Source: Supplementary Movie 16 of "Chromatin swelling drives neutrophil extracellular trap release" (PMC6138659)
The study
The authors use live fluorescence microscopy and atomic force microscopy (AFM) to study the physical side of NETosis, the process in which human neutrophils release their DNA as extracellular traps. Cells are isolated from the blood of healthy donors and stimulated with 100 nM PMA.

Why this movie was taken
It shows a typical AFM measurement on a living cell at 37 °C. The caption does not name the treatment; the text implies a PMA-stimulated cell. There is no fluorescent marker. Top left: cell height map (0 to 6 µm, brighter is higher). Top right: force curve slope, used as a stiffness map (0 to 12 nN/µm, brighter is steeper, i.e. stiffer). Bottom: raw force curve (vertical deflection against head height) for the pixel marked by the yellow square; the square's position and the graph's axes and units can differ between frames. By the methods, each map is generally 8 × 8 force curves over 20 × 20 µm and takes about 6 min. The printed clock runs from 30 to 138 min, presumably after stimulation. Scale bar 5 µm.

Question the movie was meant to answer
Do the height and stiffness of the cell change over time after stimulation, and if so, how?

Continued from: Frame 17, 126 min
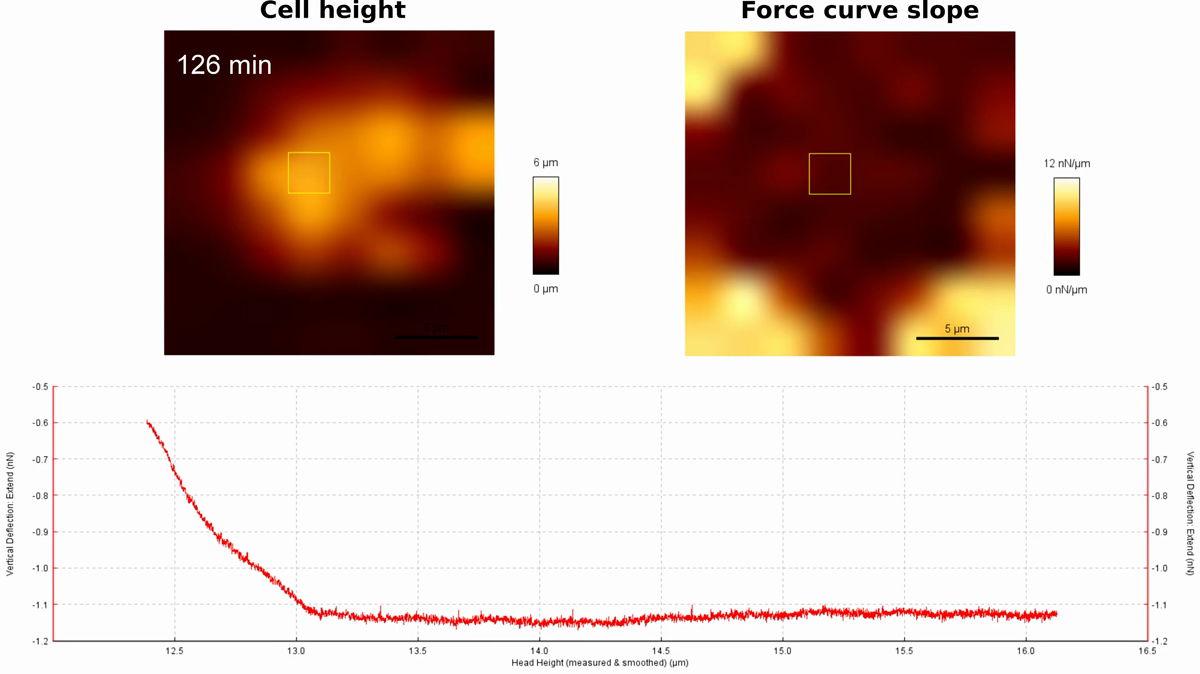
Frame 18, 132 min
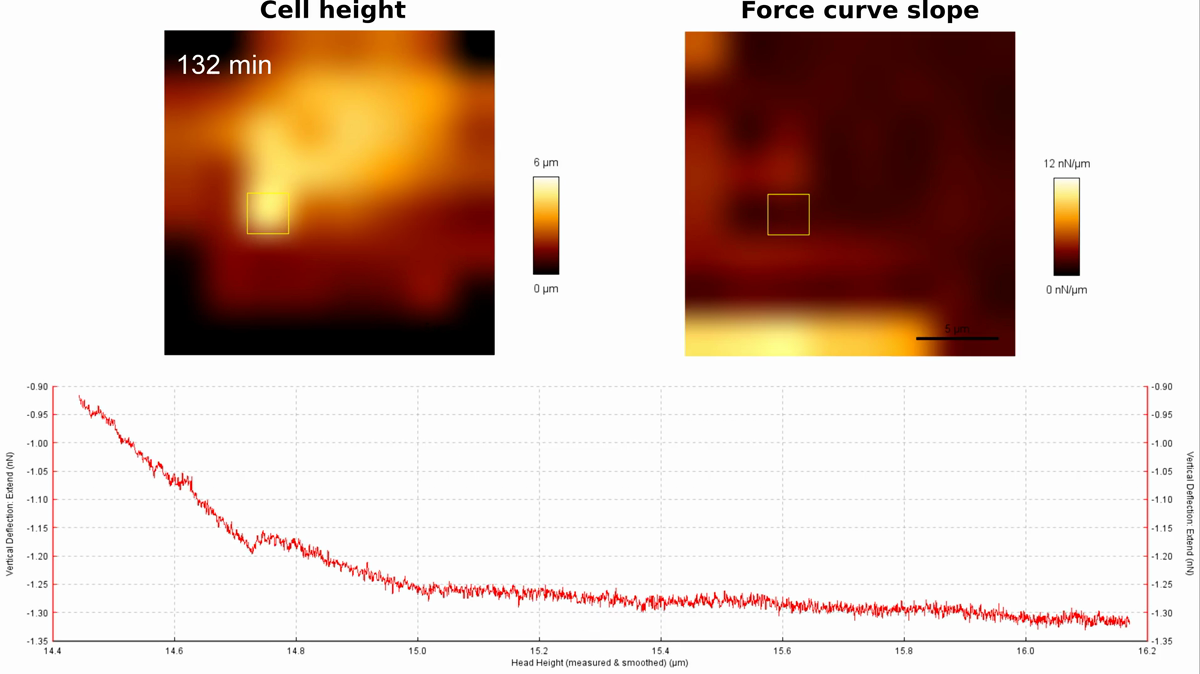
The neutrophil abruptly enlarges over one map interval, with soft material now extending far beyond the old dome. The area standing above 2 µm rises from about 110 to 190 µm². The narrow ridge of 126 min has merged into a plateau about 4-4.5 µm high with a peak near 5 µm. Low margins around it stand about 1.5-2.5 µm, and substrate-like stiffness remains mainly along one edge. A dome merely flattening would lose height, so swelling, a large bleb or membrane rupture with chromatin spilling out fits better. In other work, decondensing chromatin expands strongly once it is no longer confined. Disrupted cells with released DNA first appear around 120 min of PMA in another AFM study [PMC10486724], so the timing is plausible. Detachment, drift or another cell entering could also contribute, and some compliant corners still map near zero height, so the height reference is uncertain.

The sampled point has moved: about 340 pN takes 0.55 µm (roughly 0.6 nN/µm), with a dip of about 25 pN and a later pause. Its upward-sloping approach could be wispy material or baseline drift. Local yielding is plausible, but this is one map and release remains unproven.

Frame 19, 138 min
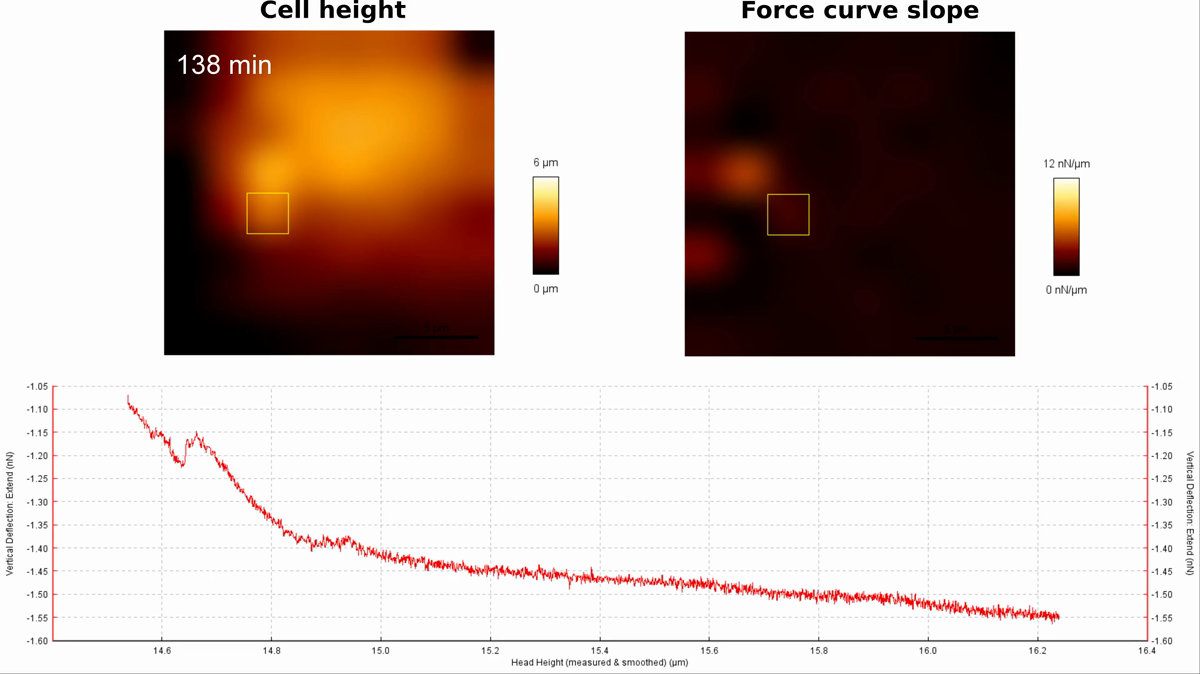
The neutrophil's enlarged state persists into a second map, so the expansion at 132 min was not a one-map bleb, and the mapped stiffness now drops again. A broad plateau, smoother and nearer 4 µm, reaches two map edges. Almost every site reads below 1 nN/µm, about half the 132 min value over the body, and the substrate-like stiffness along one edge has vanished; only two flank patches remain firmer, near 4 and 2-3 nN/µm. Membrane rupture with decondensed chromatin spreading over the substrate fits best. But the drop is as strong over the low margins as over the body, so a tip fouled by soft material, drift or detachment could also hide bare substrate.

The apparent fall in height is not good evidence of collapse. At the sampled position the map drops from almost 5 to under 3 µm, yet the tip stops about 0.1 µm higher in head position than at 132 min. With no clear substrate left, the zero reference has probably shifted.

There, about 320 pN builds over 0.33 µm, broken by a roughly 65 pN dip, larger than at 132 min and suggesting local yielding or slip. Overall, the cell lost its firm summit by about 78 min while its body became fuller; its peak height only fluctuated before this late, abrupt spread. DNA release remains unproven.

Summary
A neutrophil's resistance to the tip comes mainly from its actin cortex, with contributions from cytoplasm and nucleus. In other work, PMA-driven NETosis dismantles the cytoskeleton while chromatin decondenses and swells, until the membrane ruptures. At 30 min this cell is spread, with a dome about 4 µm high and a firm summit near 3-4 nN/µm on a body that already reads about 1-2. By 54-60 min it has drawn in its edge and rounds into a fuller body, while central firmness fluctuates. By 78 min the firm summit is gone and one end stands just over 5 µm. The softness lasts, although brief peaks and soft margins come and go between 78 and 120 min. Cortical actin loss probably contributes, perhaps with chromatin loosening. At 126 min soft material rises beside the dome; at 132 min the body abruptly enlarges, and by 138 min compliant readings fill nearly the whole map. Rupture with chromatin release fits best, but drift, detachment, another cell or a fouled tip remain possible.

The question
The movie answers this partly. Stiffness falls, chiefly at the summit: at the same grid position the local slope drops from about 3 nN/µm at 30 min to about 1 at 54 min and 0.7 at 78 min. The force curve shown at 60 min is a copy of the 30 min one and cannot be used. Elsewhere the body stays near 1-2 nN/µm until a second drop, to below 1, at 138 min, when substrate contact is also lost. The fall is not smooth, because firm patches return until 60 min. Peak height shows no steady trend: about 4 µm at 30 min, just over 5 at 78 min, nearly 6 at 96 min, about 4 at 120 min. The raised body does grow: the area above 2 µm goes from about 45-65 µm² at 30-48 min to about 100 at 72-84 min, stays near 95-120 until 126 min, then reaches 190 at 132 min. The height drop at 138 min probably reflects a shifted zero. One cell without an untreated control or DNA label cannot show that PMA or chromatin caused these changes.

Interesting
First, loss of the firm summit (lasting from 78 min, already begun at 54 min) and the fuller body precede the late enlargement (132 min) by roughly 50 min. In adherent neutrophils given other stimuli, actin disassembly comes before the other visible steps of NETosis [PMC7502743], so cortical weakening may prepare the cell for rupture rather than result from it. I am fairly sure of the order, not the cause. Combine AFM with live actin, DNA and membrane labels, and stabilise actin with jasplakinolide.

Second, local peaks just over 5 µm at 78 min, near 6 at 96 min and nearly 5 at 108 min each vanish within a map. They could be blebs where membrane detaches from a weak cortex. Confidence is low, since each spans few pixels. Fast membrane imaging during AFM, with myosin inhibition, would test this.

Third, at 138 min force rises gradually for over 1 µm before the steeper contact, at about 0.1 nN/µm, several times the earlier baseline tilt, and the low margins soften as much as the body. This could be a loose chromatin mesh, but drift or a fouled tip could mimic it. Confidence is low. Repeat curves after DNase, with a DNA dye and clean-substrate checks.

